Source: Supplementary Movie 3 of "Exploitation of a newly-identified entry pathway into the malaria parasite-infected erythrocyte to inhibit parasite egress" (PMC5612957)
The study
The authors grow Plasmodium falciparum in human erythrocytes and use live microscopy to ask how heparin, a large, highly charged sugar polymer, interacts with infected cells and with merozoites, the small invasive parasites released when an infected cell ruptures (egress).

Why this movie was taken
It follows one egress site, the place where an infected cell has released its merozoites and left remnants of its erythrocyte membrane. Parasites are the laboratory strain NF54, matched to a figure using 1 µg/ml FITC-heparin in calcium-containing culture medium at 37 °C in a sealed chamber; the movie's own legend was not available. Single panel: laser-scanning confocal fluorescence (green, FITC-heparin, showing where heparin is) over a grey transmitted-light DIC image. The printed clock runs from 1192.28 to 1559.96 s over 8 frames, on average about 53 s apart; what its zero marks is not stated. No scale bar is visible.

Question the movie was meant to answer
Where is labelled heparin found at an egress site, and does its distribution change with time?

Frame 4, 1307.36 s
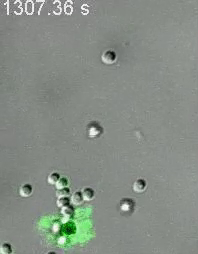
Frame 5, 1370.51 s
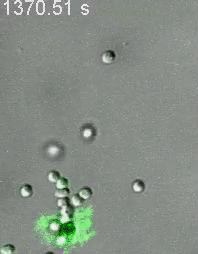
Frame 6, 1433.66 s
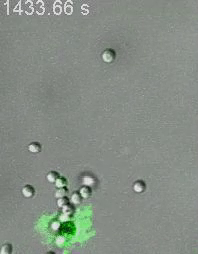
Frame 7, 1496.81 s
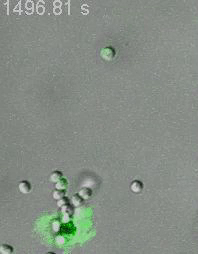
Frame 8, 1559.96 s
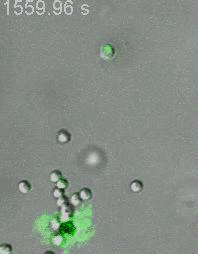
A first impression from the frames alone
One isolated body acquires heparin late, as a cap or internal zone, and shifts position over the same interval. This body shows no visible FITC-heparin in frames 1-5, a faint tint in frame 6, clear label in frame 7 and stronger, off-centre label in frame 8. It hardly moves up to frame 6, then shifts by roughly a third of its width as the label grows. The other two isolated bodies, seen under the same late focus, stay essentially unlabelled. If the body is a merozoite, three inferences are possible. Late secretion of apical ligands could create a heparin-binding cap. Membrane failure could let heparin reach basic interior proteins such as histones. Turning could reveal attached host membrane. An internal or polar zone fits the first two at least as well as uniform surface binding, but focus or turning is not excluded.

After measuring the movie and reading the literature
Late heparin spot on one freed parasite
Late in the movie, one of ten freed malaria parasites that could be followed gains a bright patch of labelled heparin; the authors already describe this kind of event, cite this movie for it, and think the label sticks to material pushed out of the parasite's front tip.

The tests that would settle the cause cannot be run here: there is no z-stack, no dye for membrane failure and no apical marker. What follows separates what is seen from what is inferred.

Freed malaria merozoites first carry heparin over their surface and then shed it. In this late movie the first reader noticed one isolated merozoite turning green again. That is real, but it is 1 of 10 bodies I could measure at both ends of the movie; 8 fall and 1 is flat. Its green excess is at background for four frames (5.2-5.3), marginal in frame 5 (7.2), then 13, 27 and 41, with background boxes never above 7.4. The label concentrates as it grows: half-maximum area falls from 184 to 56 pixels. Membrane remnant and clock text dim, so display scaling is not the cause.

Some measurements weaken the first description. The label is only about 1.5 pixels off the body's centre and brightest within its inner 4 pixels, so a cap is not demonstrated. Movement is not specific, since another isolated body jumps as far. That body also began with label rather than unlabelled. A few other bodies show late single-pixel rises without steadily rising means. All three isolated bodies change DIC relief together, a shared focus change.

The paper already covers this kind of event. It describes a third heparin target: a sudden point of fluorescence at the apical prominence after surface shedding, citing Fig. 7A and this movie. Fig. 7A shows neighbouring merozoites with a polar spot, faint label or none. The authors suggest extruded rhoptry material, or modified surface proteins, and note an earlier report of apical heparin binding, which I could not open. Late regulated release of apical organelles is independently known. I opened all seven figures; none plots apical onset.

I put apical exposure at about 80%. Against it, the frame-6 label is diffuse, the rise is gradual rather than sudden, and no pole is resolved. Membrane failure (about 12%) remains open; so does turning of this one body (about 6%), although the other nine do not gain under the same focus change. Movies 1 and 2 cannot test repetition.

What is left as new is only the two-to-three-minute build-up in one merozoite. The observation holds, the secretion reading is the published one, and interest is low.

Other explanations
1. Membrane failure with heparin entering, about 12%. For: diffuse, near-central label and falling DIC contrast. Against: the lit area shrinks as intensity grows; DIC contrast falls in all three isolated bodies; published polar spots look alike. Not tested: no dye.
2. Turning or focus reveals an existing spot, about 6%. For: shared DIC relief change from about frame 5; this body moves. Against: 9 of 10 bodies show no such gain, but one body turning alone is not excluded. Not tested: no z-stack.
3. A fluorescent particle or membrane fragment landing on it, about 2%. Against: none seen approaching. Gaps of 63 s could hide it.
4. Display or compression artefact alone, under 1%. Maximum 86 against background-box mean no higher than 7.4; contrast falls late. Compression does distort its shape.

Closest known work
PMC5612957 (source, opened) is nearest: same event, same movie cited. Left over: only the stepwise build-up in one body. It also says an earlier static-imaging paper (its ref. 53) described heparin binding to the apical region of merozoites; I searched for that paper and did not obtain it.
PMC2816683 (passages opened): regulated microneme then rhoptry release in merozoites; no heparin label in the passages read.
PMC10416508, PMC12570789 (search entries only): heparin-binding P. berghei merozoite proteins, not live spots.
PMC5731734, PMC4344246 (search entries only): sevuparin against invasion, and filmed blocking of invasion ligands; whether either shows apical heparin was not checked.

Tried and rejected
Display brightening: rejected, text and remnant dim. Field drift: rejected, remnant steps 0.5 px or less late. Equal gain in all bodies: rejected, 1 of 10 gains. Movement as a specific correlate: dropped, the left body jumps as far. Cap versus interior: undecidable; the radial profile favours a near-central projection but cannot separate an interior zone from a pole facing the viewer. Movies 1-2 cannot test it.

